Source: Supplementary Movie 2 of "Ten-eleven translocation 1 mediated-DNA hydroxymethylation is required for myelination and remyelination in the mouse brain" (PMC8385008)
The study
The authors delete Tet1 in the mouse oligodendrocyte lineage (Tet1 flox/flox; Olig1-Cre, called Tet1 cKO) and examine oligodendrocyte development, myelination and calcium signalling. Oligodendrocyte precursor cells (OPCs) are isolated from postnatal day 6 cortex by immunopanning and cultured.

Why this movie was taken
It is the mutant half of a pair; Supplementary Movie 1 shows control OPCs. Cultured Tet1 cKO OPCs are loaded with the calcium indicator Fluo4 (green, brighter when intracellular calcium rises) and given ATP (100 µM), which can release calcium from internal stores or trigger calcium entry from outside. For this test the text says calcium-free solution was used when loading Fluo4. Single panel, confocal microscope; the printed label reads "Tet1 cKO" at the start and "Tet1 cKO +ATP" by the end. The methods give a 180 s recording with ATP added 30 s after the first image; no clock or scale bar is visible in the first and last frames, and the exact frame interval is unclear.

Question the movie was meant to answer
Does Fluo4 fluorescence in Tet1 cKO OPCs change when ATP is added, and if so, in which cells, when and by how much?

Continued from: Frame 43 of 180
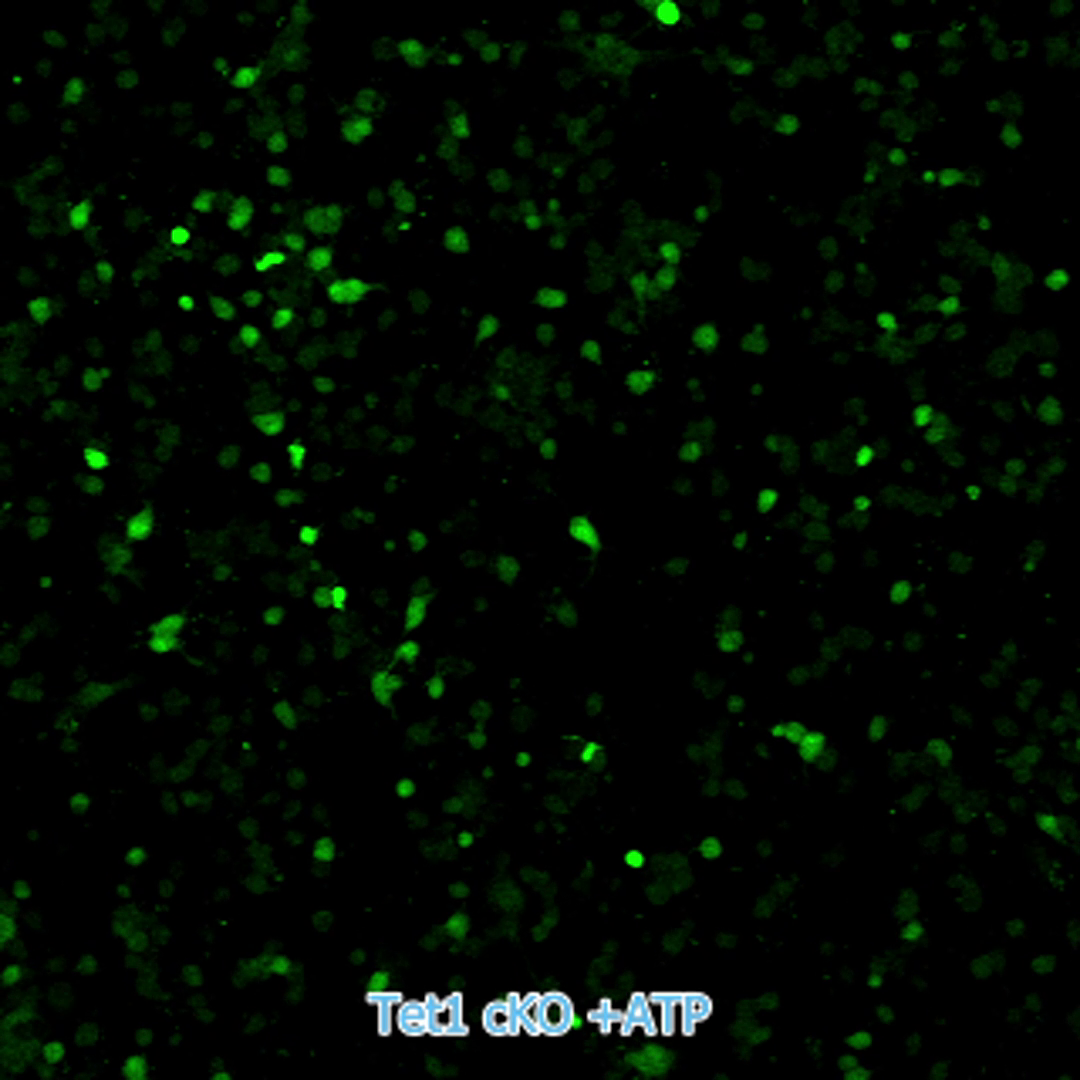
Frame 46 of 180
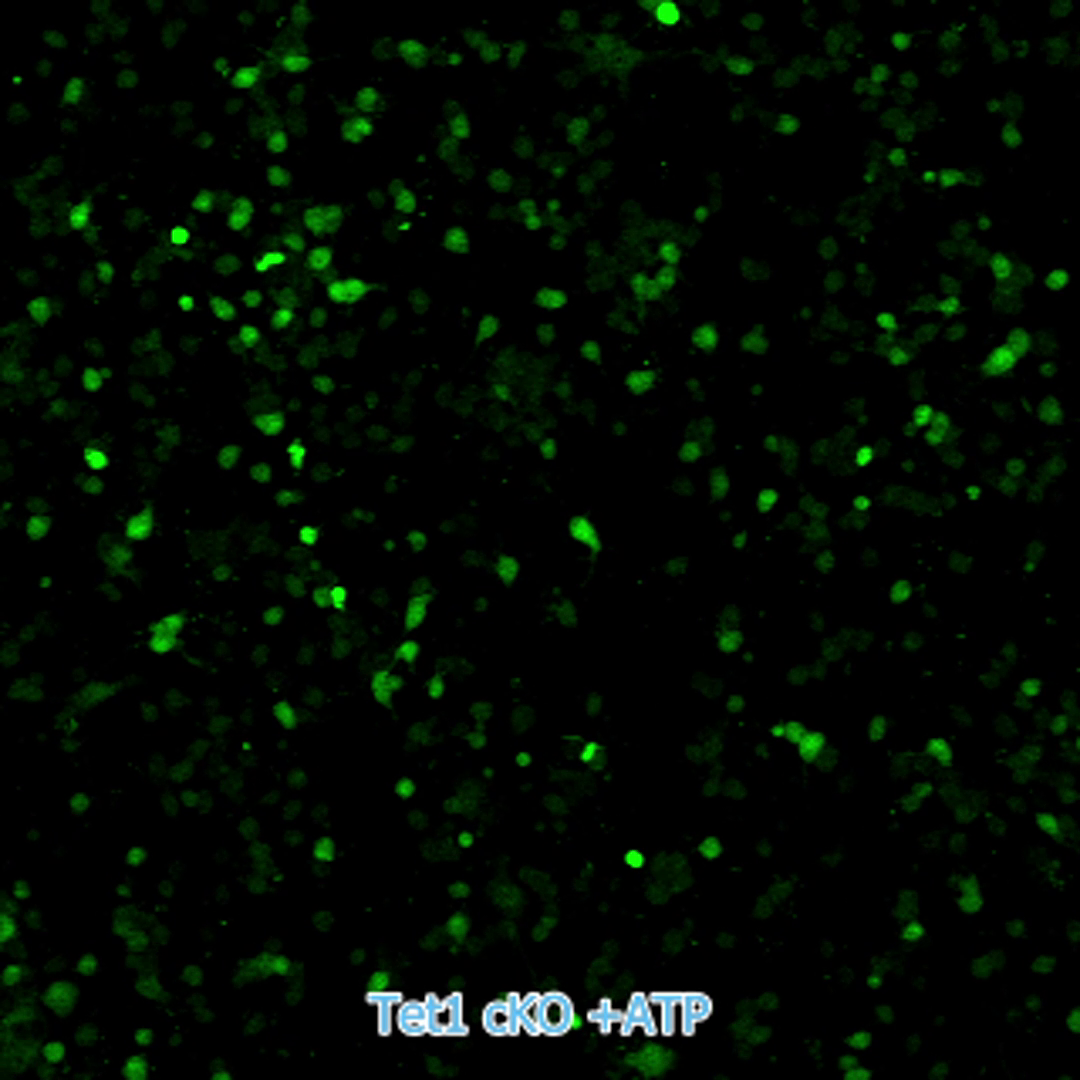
Recruitment of mutant precursors surges again, with about thirty-five more raising their calcium over these three frames. They are spread over the whole field: many join on the right, others in the upper left, upper centre and lower left. Such late responders, lying among cells that rose many frames earlier, make it likely that receptor density, IP3 build-up or store filling sets much of each cell's delay, on top of uneven ATP arrival.

The clearest sequence is on the far right. One elongated cell starts to rise at frame 44 and is bright by frame 45, then the cell touching it brightens by frame 46. This could be a local relay, through released ATP or gap junctions, or just two cells with different delays. Other newcomers are isolated, so a relay is not needed for most.

Most earlier responders remain elevated, with no clear general recovery. Many cells are still near baseline.

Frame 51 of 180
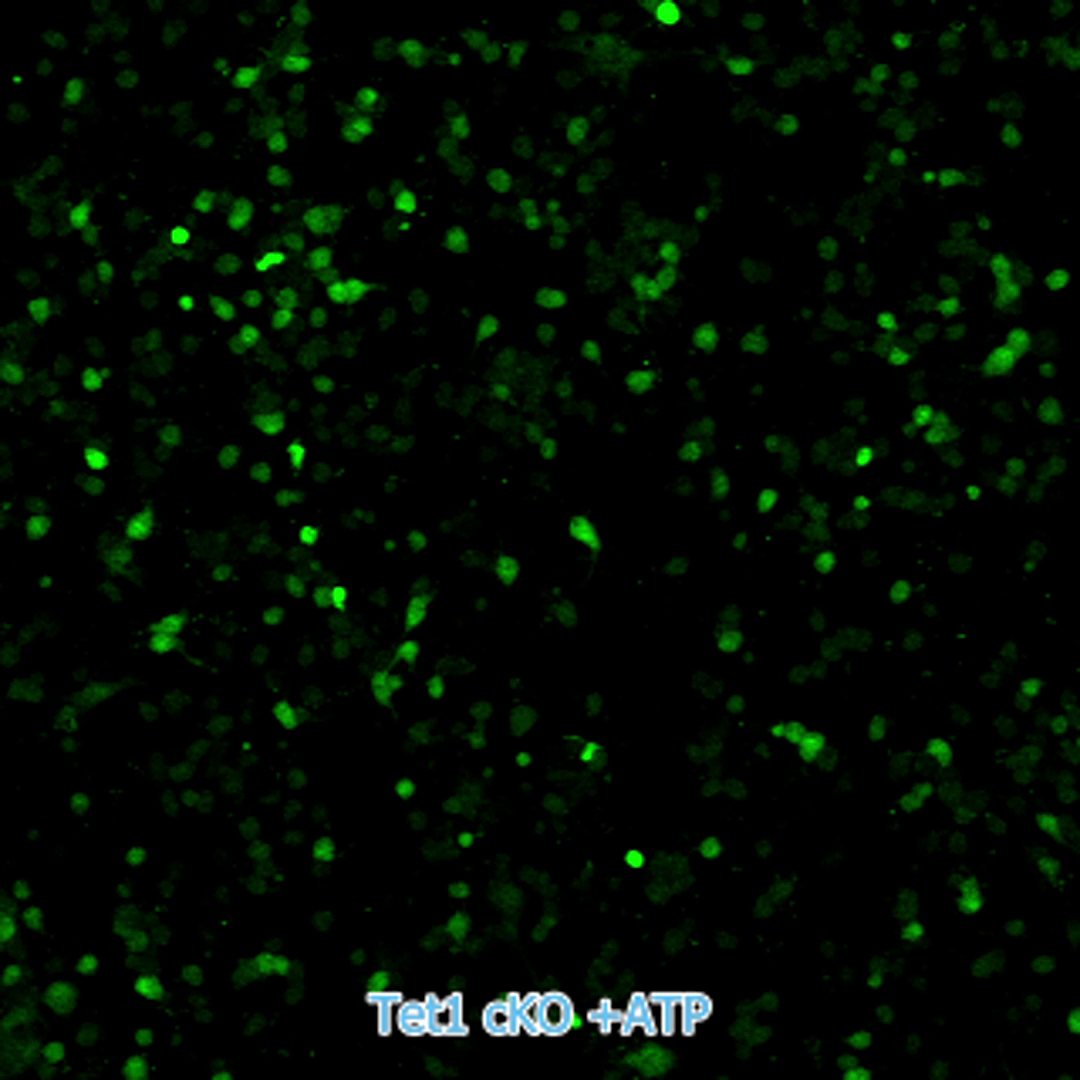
The calcium response is still recruiting mutant precursors but is slowing: about two dozen newcomers over these five frames, against about thirty-five in the previous three. They remain scattered, with cells joining at the left edge, in the lower left, right of centre and at lower right, among neighbours that stay dim. Many of these newcomers climb over several frames rather than jumping, as expected where receptor drive or store calcium is low and IP3 builds slowly. The cells most sensitive to ATP have probably already fired.

In the upper right, a cell brightens beside one that was already elevated. It could be a local relay or simply a longer delay, and the isolated newcomers do not need a relay.

Most earlier responders stay elevated, but about fifteen, scattered over the field, have started to dim. Pumps may be starting to overtake release in those cells, though this is too few to call general recovery. A plateau this long could reflect continuing IP3-driven release, slow clearance or, if the bath contains calcium, entry from outside.

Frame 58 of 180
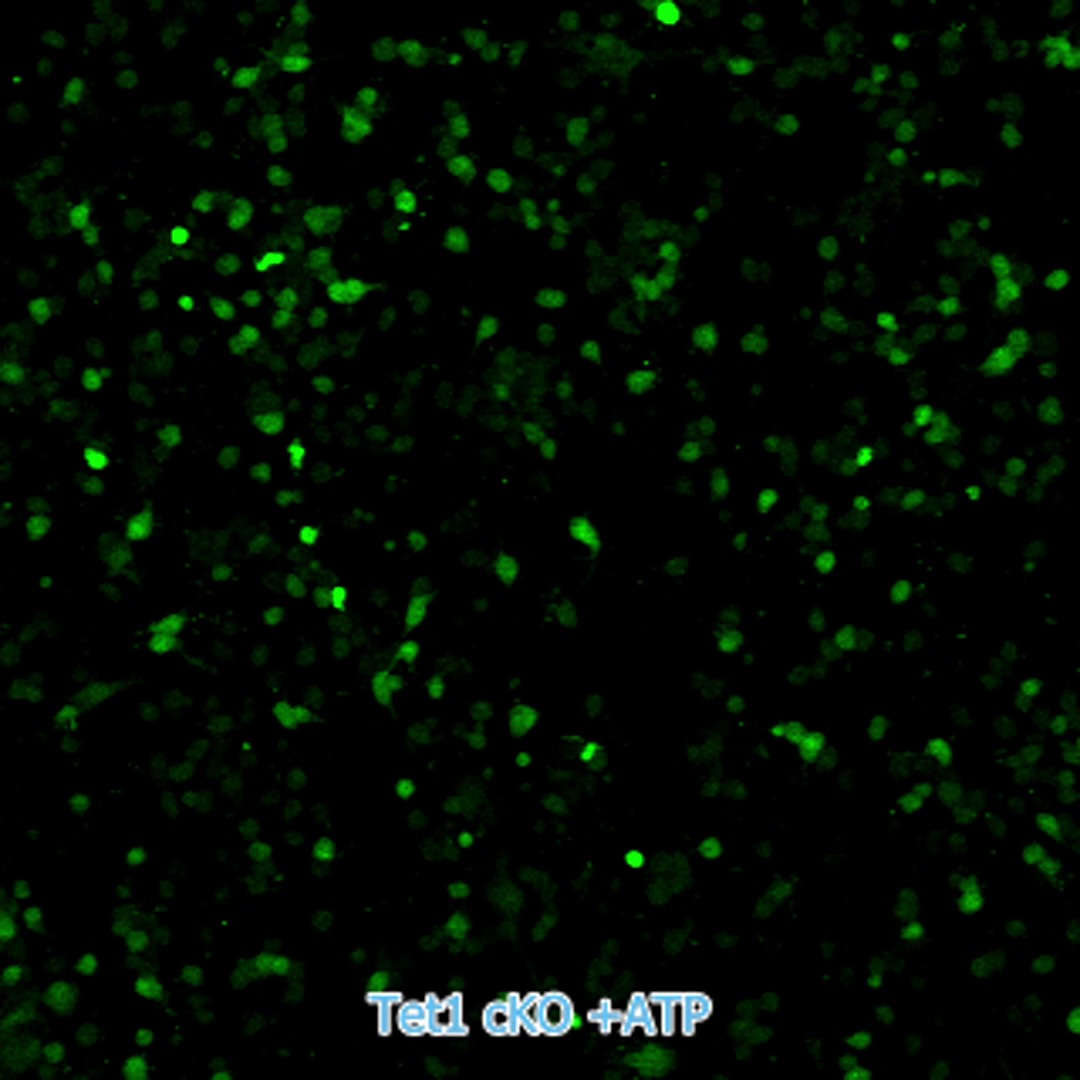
The ATP response is nearing the end of its recruitment phase: about twenty more mutant precursors pass the middle of their rise, but over seven frames rather than five, and the summed signal of the field peaks near frame 56. They remain scattered, including a cluster at the upper right edge, a rounded cell in the upper centre already bright by frame 55, and others near the lower centre and right of centre. Most climb over about ten frames instead of jumping, which probably reflects weaker receptor drive or IP3 that takes longer to reach threshold.

In the lower left, a process-bearing cell brightens against an earlier responder. A local relay could do this, but most newcomers again need none.

Dimming is now clearer, with over a quarter of the responders, many of them in the upper left, falling part-way toward baseline while the steadily bright cells hold their level. That cell-selective loss argues against bleaching or focus change and suggests that calcium pumps are overtaking release. Most responders still stay elevated, so recovery is slow and begins cell by cell.

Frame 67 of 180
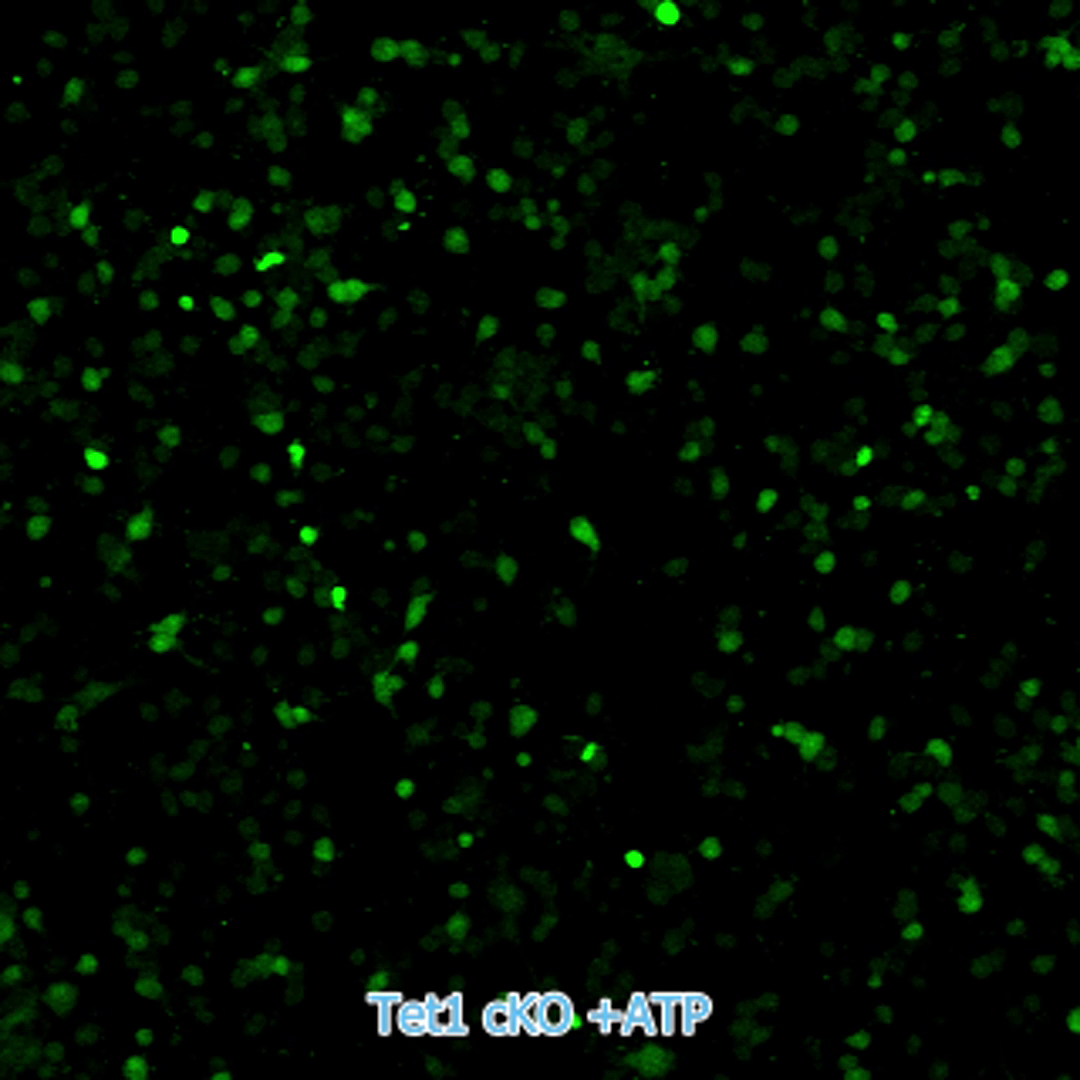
The balance in the mutant precursors is tipping from calcium release toward clearance. Only a handful of clear newcomers appear in nine frames, including one beside an already elevated cell near the top, one right of centre and one touching an earlier responder lower on the right. Nearly all cells able to respond at this ATP dose have probably done so by now.

Recovery is spreading through the field: about two thirds of responders have now lost part of their rise, against under a third at frame 58. They include several in the upper left, the process-bearing cell in the lower left and an elongated cell on the right. The decline is gradual and partial, unlike the one- or two-frame onsets of the early responders. Such asymmetry is expected when channels open abruptly but ER and plasma-membrane pumps work steadily against fading release. The steadily bright cells still hold their level, so bleaching is unlikely to explain the dimming.

Many other responders, including the large central cell, remain elevated. Their persistence could reflect continuing release, weaker pumping or calcium entry, which this movie cannot separate.

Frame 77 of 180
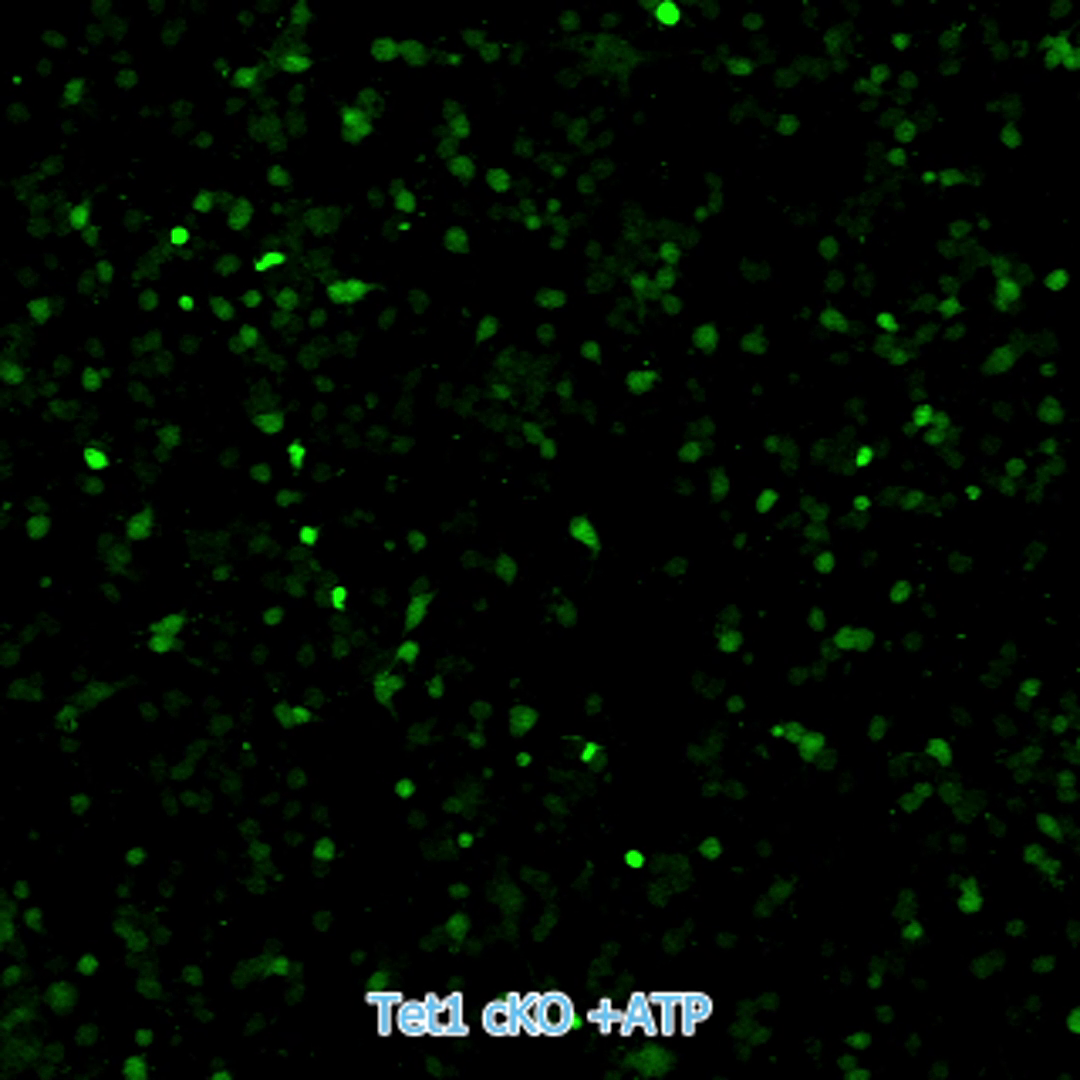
Clearance now dominates in the mutant precursors, with recruitment almost finished. Responders in the upper left keep fading in small steps, and the decline is now obvious elsewhere: a rounded cell in the upper centre falls from clearly elevated to nearly as dim as its resting neighbours, and the elongated cell on the far right loses more signal. Only a few cells run against this. The dimmer partner of a touching pair at lower right comes to match its neighbour, and two dim cells just right of the upper centre climb very slowly over the whole interval. Such ramps suggest weak receptor drive that never triggers the steep, self-amplifying release seen earlier, though slow calcium entry could look the same.

The steadily bright cells still hold their level, so the fading again looks like calcium removal rather than bleaching. Release is probably waning through receptor desensitisation, emptying stores or ATP breakdown, letting pumps win.

Recovery speed differs widely between cells: the large central cell and several process-bearing cells remain well above baseline. I see no clear second rise in recovering cells, so these responses look like single, slow transients rather than oscillations so far.

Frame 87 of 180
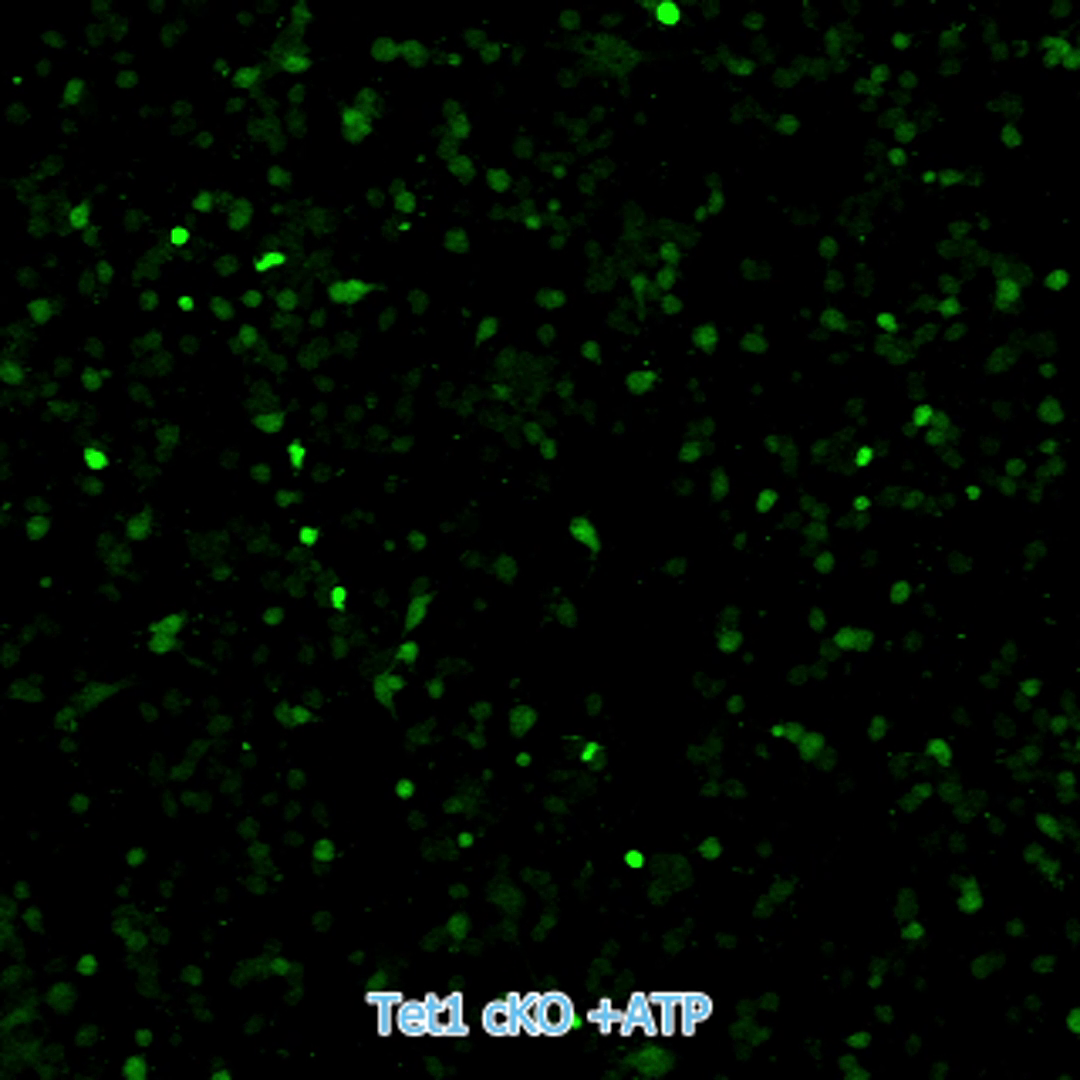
Calcium clearance continues slowly in the mutant precursors, with no new wave of recruitment. By frame 87 the average responder has lost about half of its rise. Responders in the upper left lose more signal over these ten frames, and the elongated cell on the far right falls nearer to its dim neighbours. The two slow climbers right of the upper centre reach several times their resting level by frame 87, half a minute or more after most cells peaked if frames are one second apart, so a few cells still gain calcium while the rest clear it. The large central cell and a process-bearing cell in the upper left stay clearly elevated, so recovery differs from cell to cell.

This slow, uneven decline fits pumps working against fading release, while the persistent cells may have weaker clearance, longer-lasting IP3 signalling or calcium entry. I still see no clear second rise, which favours one prolonged response over oscillations.

The very brightest cells are at the detector's ceiling and say little about bleaching. Most of the fairly bright cells below that ceiling have lost only a few percent, however, so bleaching can explain little of the fall in responders.

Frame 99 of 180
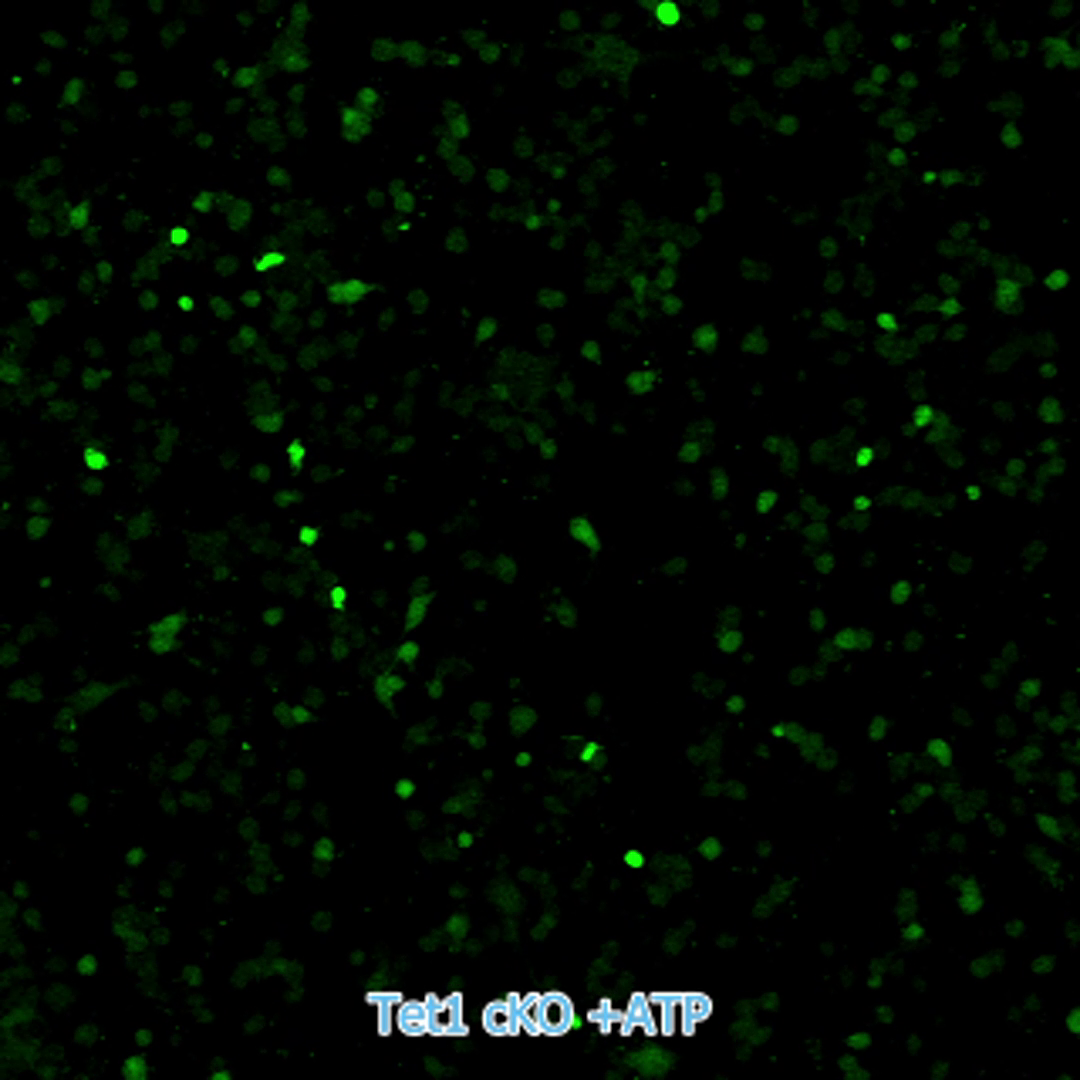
The mutant precursors keep clearing calcium, but one cell fires again. A cell near the top, left of the midline, responded strongly around frame 50 and had lost about four fifths of its rise by the early eighties; from about frame 88 it rises again and by frame 99 has regained more than half of its first peak. This shows that in at least one cell the stores still held calcium, or had refilled, and could be reopened, so receptor desensitisation and store depletion were not complete there. Its neighbours do not repeat, so oscillation is the exception. A rounded cell lower on the right, which had drifted slightly down, also steps up by nearly half within two or three frames at frame 97, a late rise of unclear cause.

Elsewhere several responders dim by frame 99, including a cell in a lower-right cluster, one at the upper right edge and the elongated cell on the far right, now back at its resting level. The falls are smooth: a rounded responder left of centre loses signal over a dozen frames rather than switching off. Steady pumping against a slowly fading release would give this shape.

The large central cell and the process-bearing cell in the upper left remain well above baseline, though dimmer.

